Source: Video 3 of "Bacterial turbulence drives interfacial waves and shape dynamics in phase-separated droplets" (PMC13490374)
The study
The authors enclose dense suspensions of motile E. coli (BW25113) in dextran-rich droplets surrounded by a PEG-rich liquid, and compare imaging with a continuum computer model of an active fluid droplet in a passive fluid.

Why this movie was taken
It shows the equatorial plane of droplets at the lower of two bacterial densities (about 21% by volume). Top row (Exp): spinning disk confocal experiments, droplet radius 39.6 µm (left) and 273.5 µm (right, only part in view). Bottom row (Sim): simulated droplets of radius 12 (left) and 32 (right), in simulation units. The bright area is the droplet; in the experiments fluorescein-dextran labels the dextran-rich phase. Arrows show local flow, measured by particle image velocimetry in the experiments; colour from yellow to red gives speed (0 to 10 µm/s; 0 to 0.2 in simulation). The black outline in the simulations is probably the droplet boundary. Scale bars: 20 µm, 50 µm, and 10 simulation units. Clocks run 0 to 19.8 s (experiment) and 0 to 99 (simulation).

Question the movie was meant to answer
How does the material inside the droplets move, what does the droplet edge do over time, and how do droplet sizes, and experiment and simulation, compare?

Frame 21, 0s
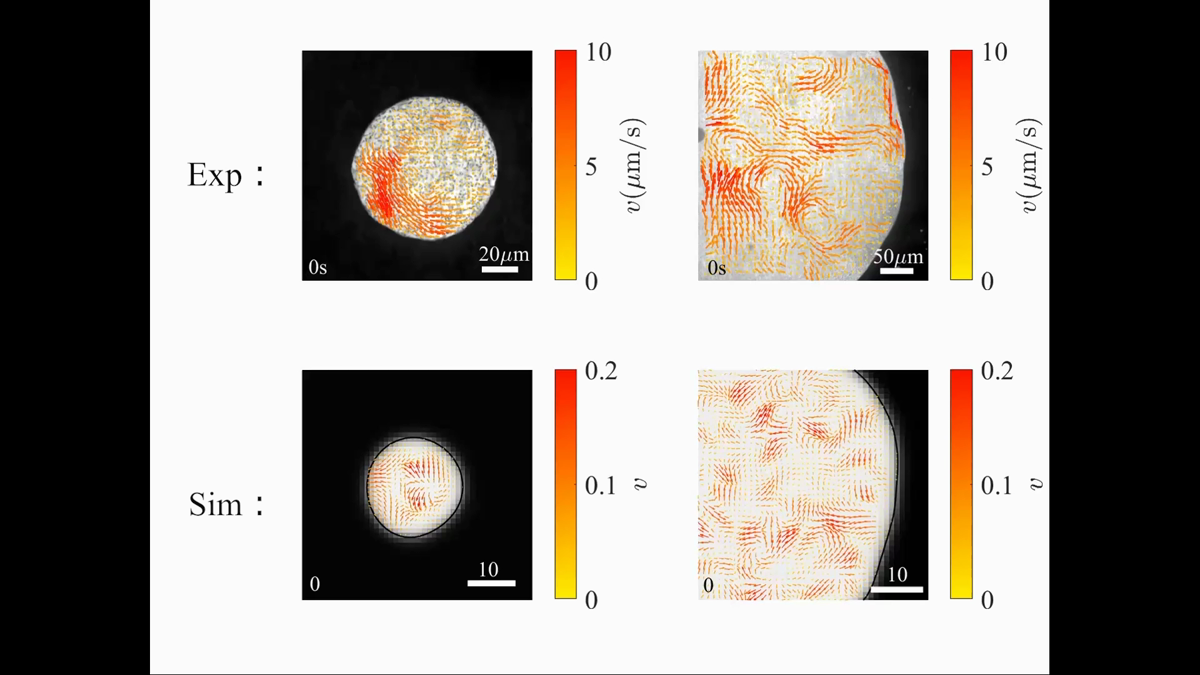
Each droplet encloses a crowd of swimming E. coli in a dextran-rich phase, shown by fluorescein-dextran, surrounded by PEG-rich liquid. Each cell's rotating flagellar bundle pushes fluid backward while its body pushes fluid forward. From other work, dense suspensions of such "pushers" align with their neighbours and their combined stresses drive swirling collective flow, often called bacterial turbulence. Dextran-PEG interfaces typically have very low tension, so these flows could plausibly bend the edge, while tension pulls it back toward round. The experiment asks how droplet size sets this contest, and whether a continuum active-fluid model reproduces it.

At the start, the bacteria are already moving collectively. In the small droplet, one fast stream near 10 µm/s hugs one flank and turns along the adjoining edge, while the rest is slow; a single flow structure spans much of the droplet, which is nearly round. The large droplet has room for several vortices and jets, tens of micrometres or more across, including one stream reaching the interface and fast flow along it; its visible edge is smooth and gently curved.

The simulated droplets show the same contrast, with a few flow patches in the small one and many in the large, inside smooth outlines.

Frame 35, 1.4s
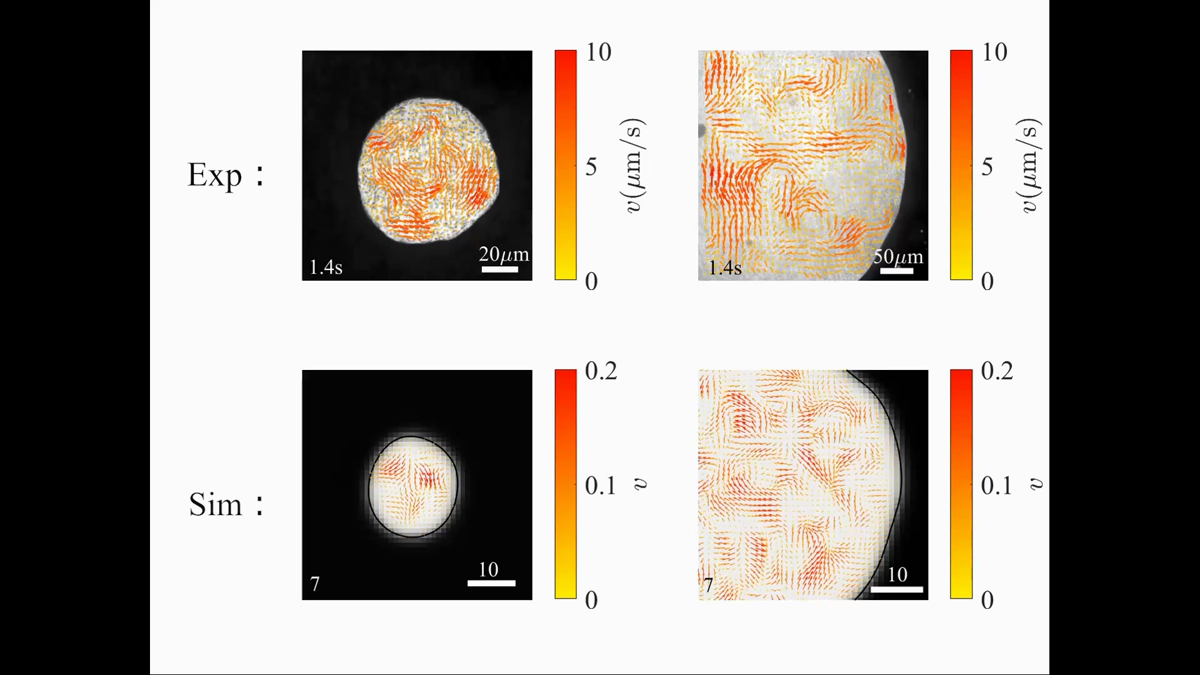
The bacteria in the small droplet keep their collective stream for only about a second. It slides down the same flank while still fast until about 1 s, then breaks up, and by 1.4 s several shorter patches pointing different ways fill the droplet. This is probably the usual instability of aligned pushers, whose own stresses bend and split their streams, though flow out of the imaged plane could contribute.

The interface yields while the stream is still running. By 0.8 s the upper part of that flank has drawn in by nearly 4 µm, and by about 1.2 s the edge at the stream's lower end has moved out by about 4 µm. Such opposite movements cannot be whole-droplet drift, so active stress is probably pushing against low tension. By 1.4 s the outline also gains a blunt corner below a new fast patch on the opposite flank.

In the large droplet, the main jets persist while smaller swirls shift, and the edge barely changes. Its broader structures, at similar speeds, should take longer to turn over.

Both simulated droplets reorganise their flow; the small one narrows into a slight oval and the large one's edge bulges gently.

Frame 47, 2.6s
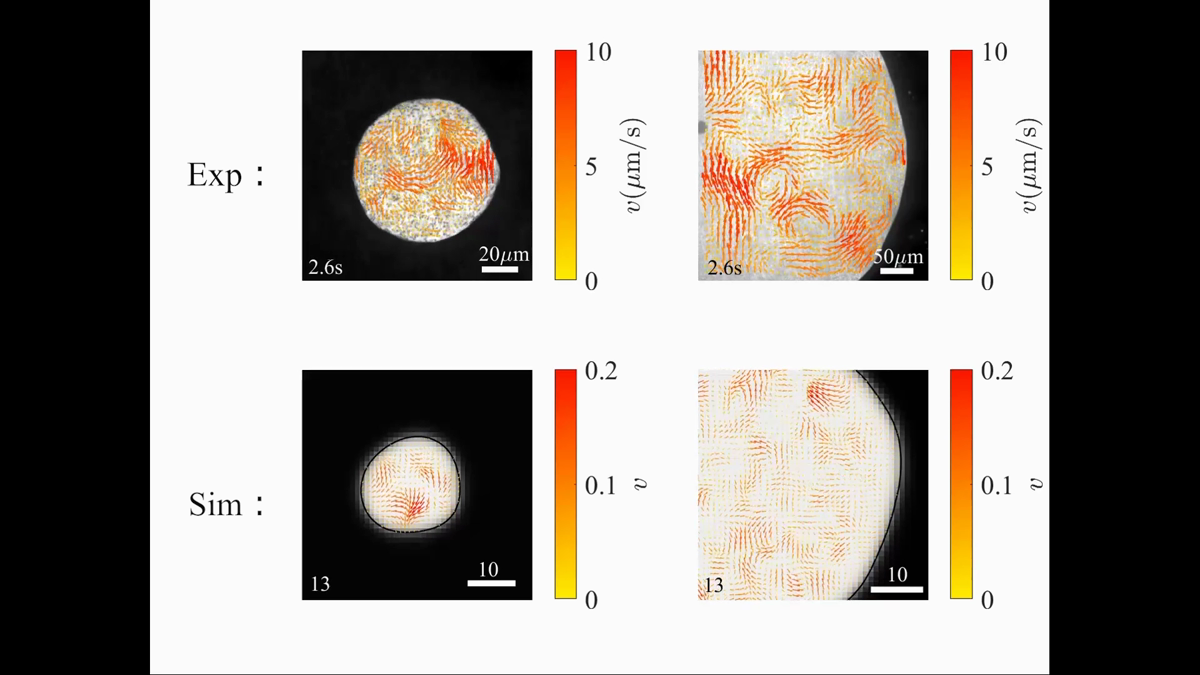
The bacteria in the small droplet keep building and losing collective streams within fractions of a second. A fast patch grows beside the upper part of the drawn-in flank by about 1.8 s and fades by 2.4 s, when another appears in the interior; by 2.6 s a stream near 10 µm/s reaches the opposite flank.

The edge responds locally: the drawn-in flank moves back out by about 2.5 µm beside the new patch, while the lower edge bulge left by the first stream sinks back by a similar amount and the opposite flank hardly moves. Nearby active flow probably pushed the flank out, while tension probably took over where the stress had gone, also rounding off the earlier blunt corner.

In the large droplet, the strongest jet persists, a neighbouring swirl becomes more closed and the cross-stream weakens. A new jet grows steadily beside the lower interface, while the edge barely changes. These gradual changes support slower turnover.

The small simulated droplet loses its oval, becoming broader with a flattened side. Flow in the large one weakens widely, unlike its experimental counterpart, probably a temporary lull.

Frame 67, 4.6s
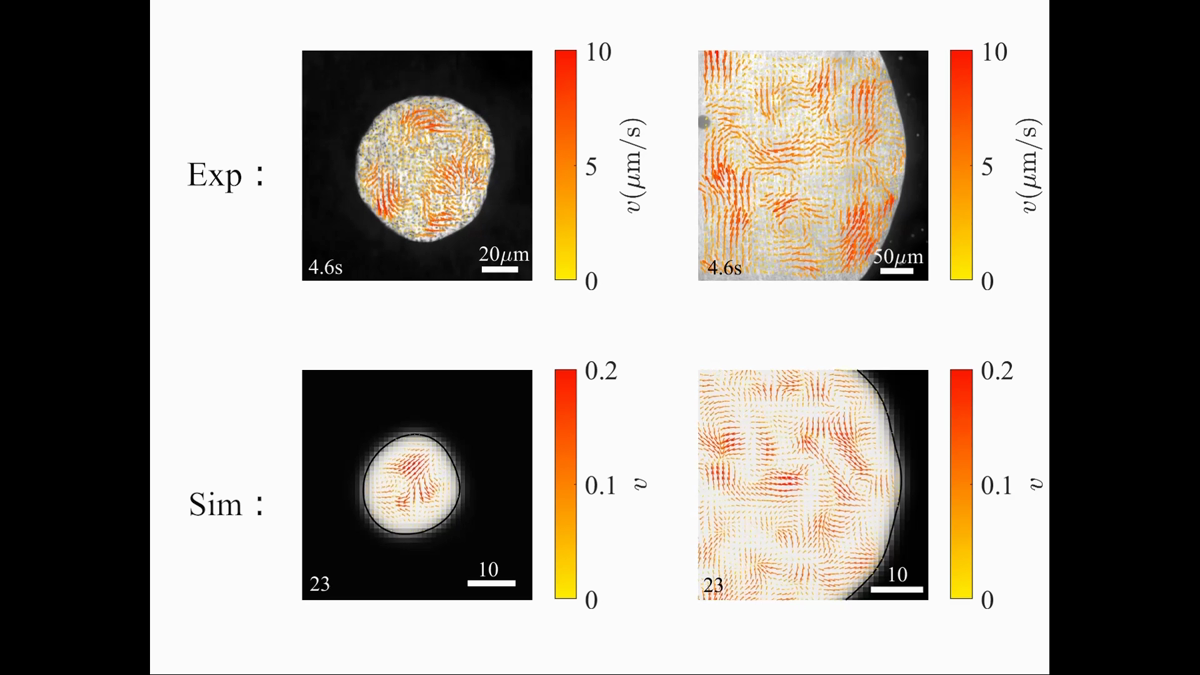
The bacteria in the small droplet briefly pool their pushing into one large stream, then lose it. The fast patch near the opposite flank widens by 2.8 s and stays near 10 µm/s at 3.2 s, then splits by 3.6 s into differently directed patches. Several of these strengthen again at 4–4.4 s, one of them moving to a lower flank, before flow is weak almost everywhere at 4.6 s. This repeats the build-up and break-up seen earlier, consistent with pusher instability.

The interface follows with a short delay: the flank beside the large stream comes to a blunt point at about 3.6 s, with a flattened stretch below, then draws in by 2–3 µm by 4.6 s, leaving an angular outline. Probably the stream held the flank out, and tension and new flows reshaped it once it broke.

In the large droplet, turnover has now caught up with the main structures: the strongest jet weakens and the closed swirl opens, while the jet beside the lower interface lengthens. The edge still barely moves.

Flow recovers in the large simulated droplet, supporting a temporary lull; the small one's flattened side rounds out as its fast patch relocates.

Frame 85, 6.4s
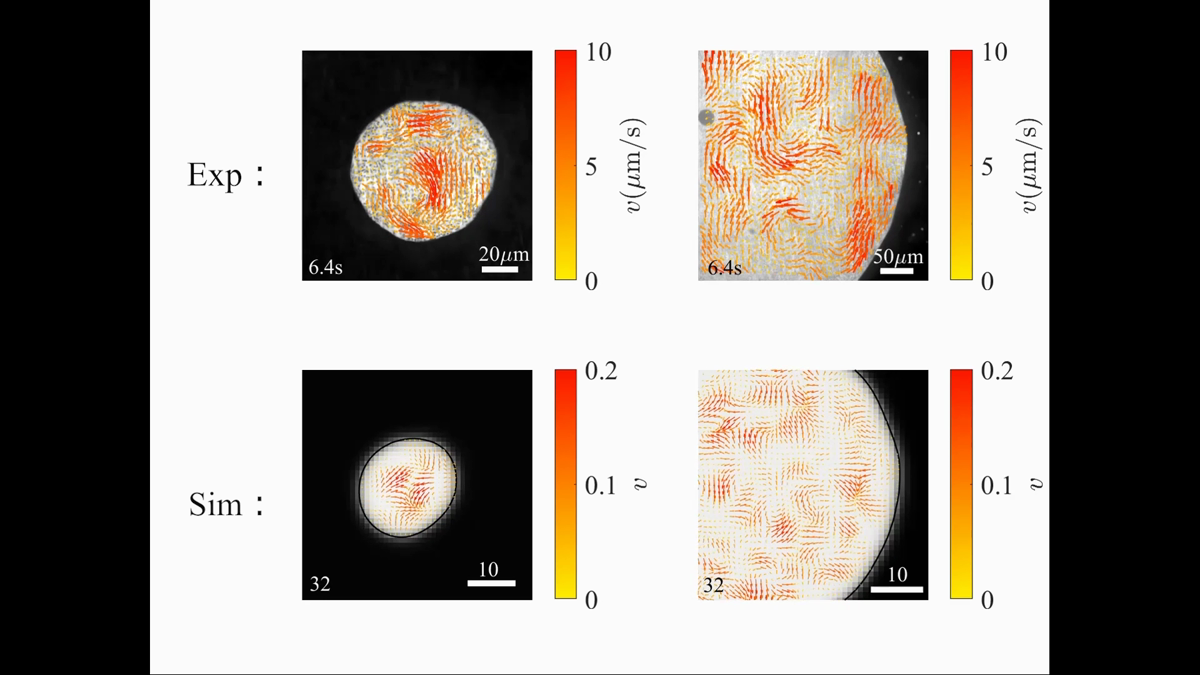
The bacteria in the small droplet shift their collective pushing from the edge to the interior. Streams at the upper edge and one lower flank strengthen by 4.8–5.2 s; the flank stream then fades. By 6 s a new stream runs from the upper part through the centre, becoming a broad, curved jet near 10 µm/s at 6.4 s.

The droplet widens by about 4 µm and shortens by about 3 µm as its top flattens, so this is shape change rather than drift alone. Flow along the flattened top suggests that active flow is redistributing material sideways, although material may also be moving out of the imaged plane.

In the large droplet, the formerly strongest jet rallies around 5.2 s, then shrinks, while an interior stream strengthens and curves into the cross-stream. A fast jet beside the lower interface lasts throughout, yet the edge barely moves, perhaps because it runs largely along it.

The small simulated droplet becomes a tilted oval; the large one smooths its bulge as its flow patches rearrange.

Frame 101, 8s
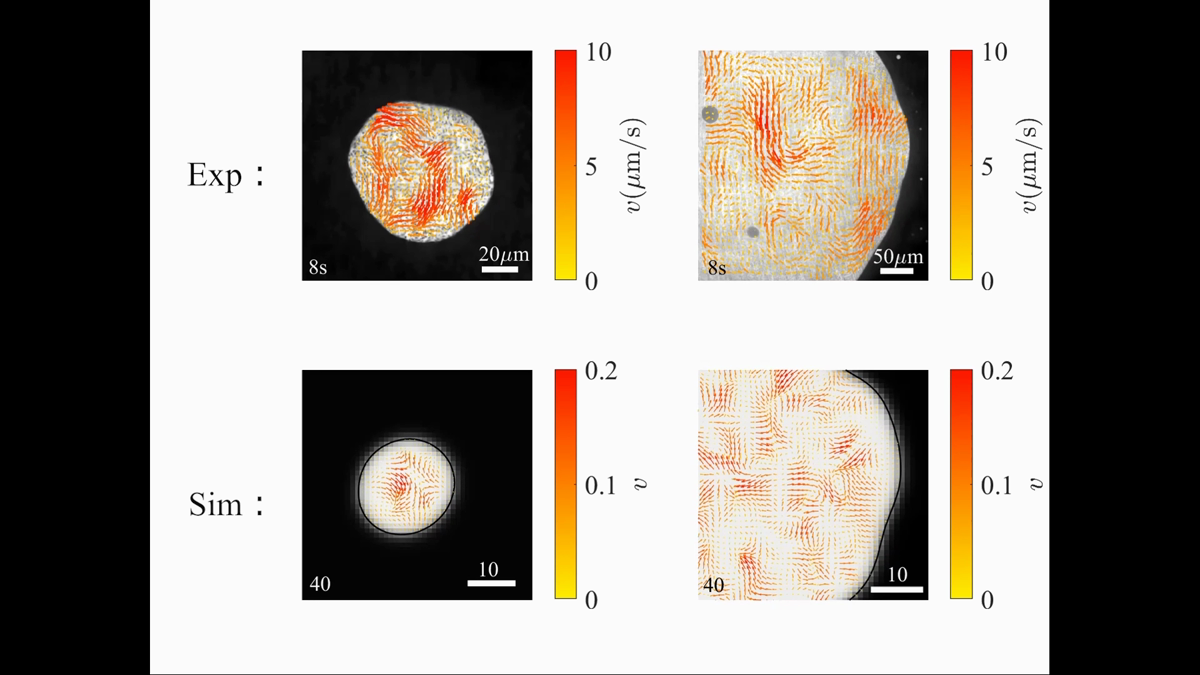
The bacteria in the small droplet now hold a collective stream for longer than before. The interior jet links with the upper stream around 6.6 s, then narrows and hooks at its lower end by 7.4 s, yet a fast stream still runs through the interior at 8 s. From 7.6 s, new streams also build along one flank and at the upper edge, so fast flow is spread through much of the droplet. Bending and branching again fit pusher instability.

The flattened top gives way to a blunt shoulder exactly where the new edge stream turns along the interface, while the opposite upper flank straightens and draws in. Local active stress probably pushes out the shoulder, with tension or flow elsewhere reshaping the other side.

In the large droplet, the lower interface jet weakens by about 7.2 s and only partly recovers, while the interior stream becomes the main curved jet. Farther up, a stream meets the interface at an angle, and there the edge begins to bulge, moving out by 4–5 µm. Active stress probably contributes, although such a shift is small beside a radius of 273.5 µm.

The small simulated droplet rounds up around one main flow patch; the large one's edge becomes wavy, bulging above a flattened stretch.

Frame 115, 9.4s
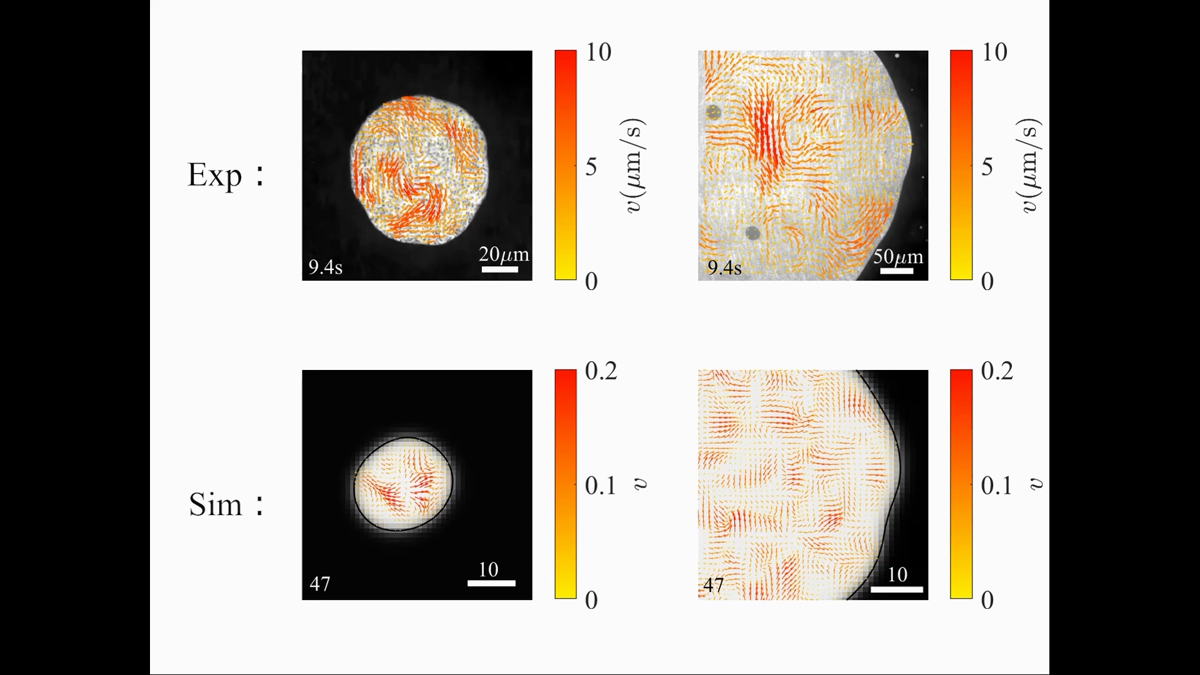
The bacteria in the small droplet lose their interior stream and rebuild a new one within about a second. Interior flow weakens by 8.4 s, regrows in the lower half as a winding stream by 8.8 s, and drops to a low across the whole plane at 9 s. By 9.2–9.4 s a winding stream again curls through the lower half, while a separate stream runs along one flank and flow revives at the upper edge. The near-complete low lasts about 0.2 s, so it may be partly a measurement effect.

The droplet narrows by about 4 µm and lengthens by about 5 µm. The blunt shoulder rounds off after its edge stream fades, consistent with tension smoothing it. The flank beside the new stream loses its point and straightens, so flow along an edge need not push it outward.

In the large droplet, the interior jet persists and straightens while flow along the upper interface weakens. Its edge now shifts visibly, becoming slightly more pointed at mid-height as the lower flank flattens.

The small simulated droplet splits its flow into two patches and becomes a tilted oval; the large one's upper edge moves outward.

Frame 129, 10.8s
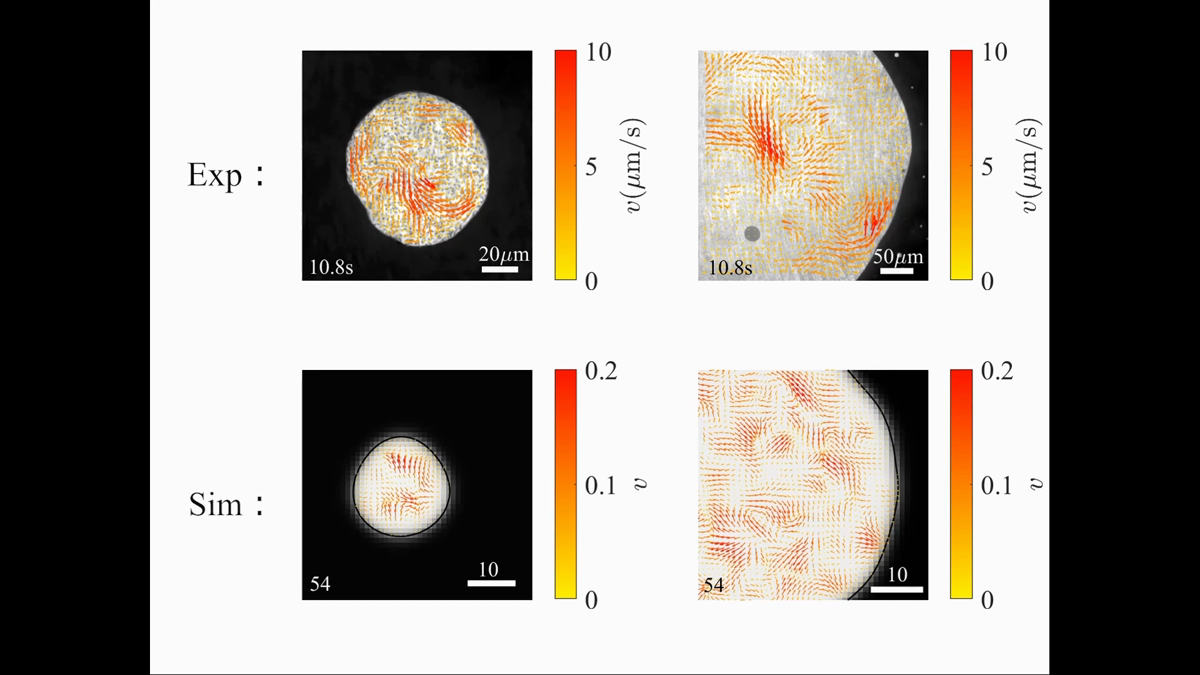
The bacteria in the small droplet again lose one collective stream and gather another. The lower-half stream shrinks to short patches by 9.8–10 s, then fast flow returns in several places and concentrates low in the interior by 10.6 s. By 10.8 s it has spread into a stream curving toward one lower flank, fitting the bending instability noted earlier.

The interface deforms unevenly: the upper half rounds out by about 2 µm, while the lower flank opposite that stream draws in, leaving a shallow hollow. Tension alone would smooth such a hollow, so active flow is probably holding it in.

In the large droplet, the interior jet persists and tilts as the lower interface jet strengthens to near 10 µm/s, yet the edge barely moves. One dark inclusion fades almost in place, perhaps leaving the imaged plane.

The small simulated droplet merges its two patches, then splits them along a new direction, becoming taller; the large one's flattened lower flank fills out.

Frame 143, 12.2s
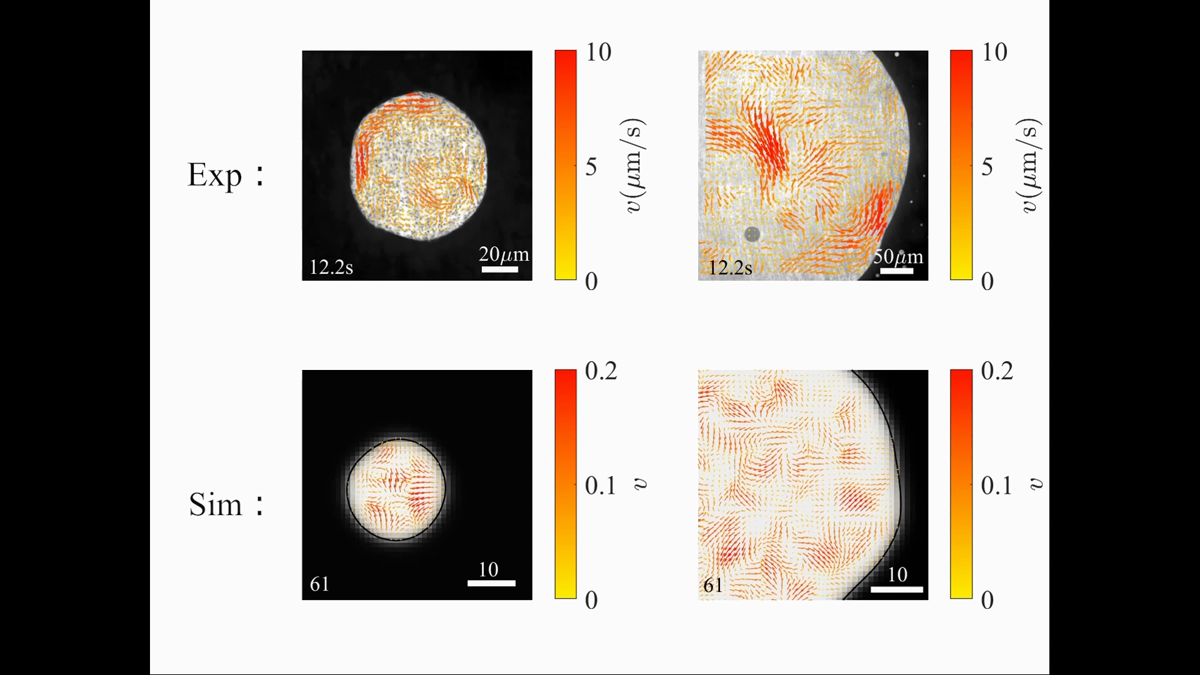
The bacteria in the small droplet shift their collective pushing from the lower interior to the interface. The lower stream shortens and then re-forms as a curved stream beside one lower flank by 11.4 s, while fast flow builds along the opposite flank from about 11 s. That flow extends around the upper shoulder, so by 12.2 s an arc near 10 µm/s hugs the edge and the interior has slowed.

The hollow persists just below this flank stream until about 11.8 s and fills by 12 s. It outlasts the retreat of the lower stream by roughly half a second. This fits active flow having shaped it and tension smoothing it afterward, but the neighbouring flank stream could also have kept it in. The outline becomes rounder despite the fast edge arc, and about 3 µm smaller both ways, so some material may have left the imaged plane.

In the large droplet, both main jets persist with fluctuating speed. Its bulge at mid-height draws back by about 3 µm, so its outward shift is reversible.

The small simulated droplet breaks into several flow patches before one dominates near a flank, and rounds slightly; the large one's edge bulges lower down as its lowest stretch straightens.

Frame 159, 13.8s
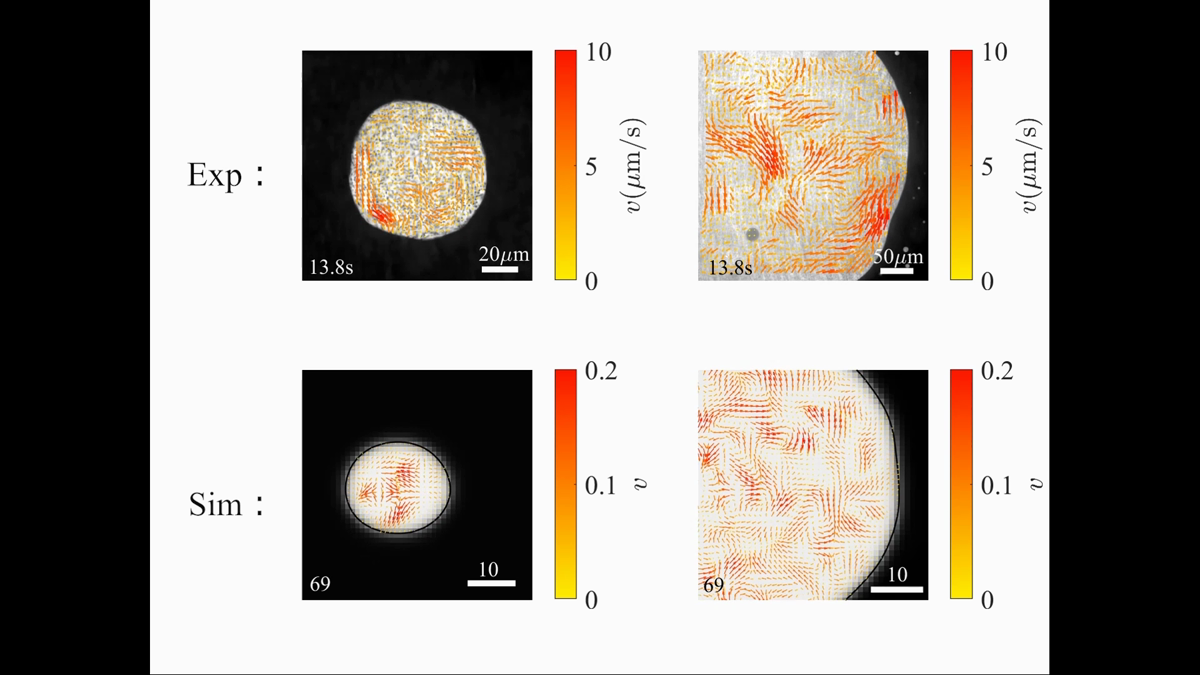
The bacteria in the small droplet keep their collective stream at the interface, so that with its build-up from about 11 s it lasts nearly 3 s, far longer than most earlier streams. The arc loses its upper part by 12.6 s, while the flank part stays near 10 µm/s, extends down the edge by 13–13.4 s, then shrinks by 13.8 s to a short fast patch where the edge turns. A second fast patch meets the opposite flank around 13.2–13.6 s. The curved boundary may steer the swimmers and delay the bending that breaks up interior streams.

The interface deforms at the long stream's lower end: a blunt corner appears by 13 s, shifts down with the fast flow and begins to round off by 13.8 s. Active stress probably pushes it out there. The top, now slower, flattens and drops by about 5 µm with no change in width, and the section loses about 5% of its area, so some material probably leaves the imaged plane.

In the large droplet, both main jets dip briefly around 13 s, then the lower interface jet recovers and fast flow appears at the upper interface. The edge beside the lower jet moves out by about 4 µm.

The small simulated droplet becomes a wide oval as its flow splits; the large one's edge smooths.

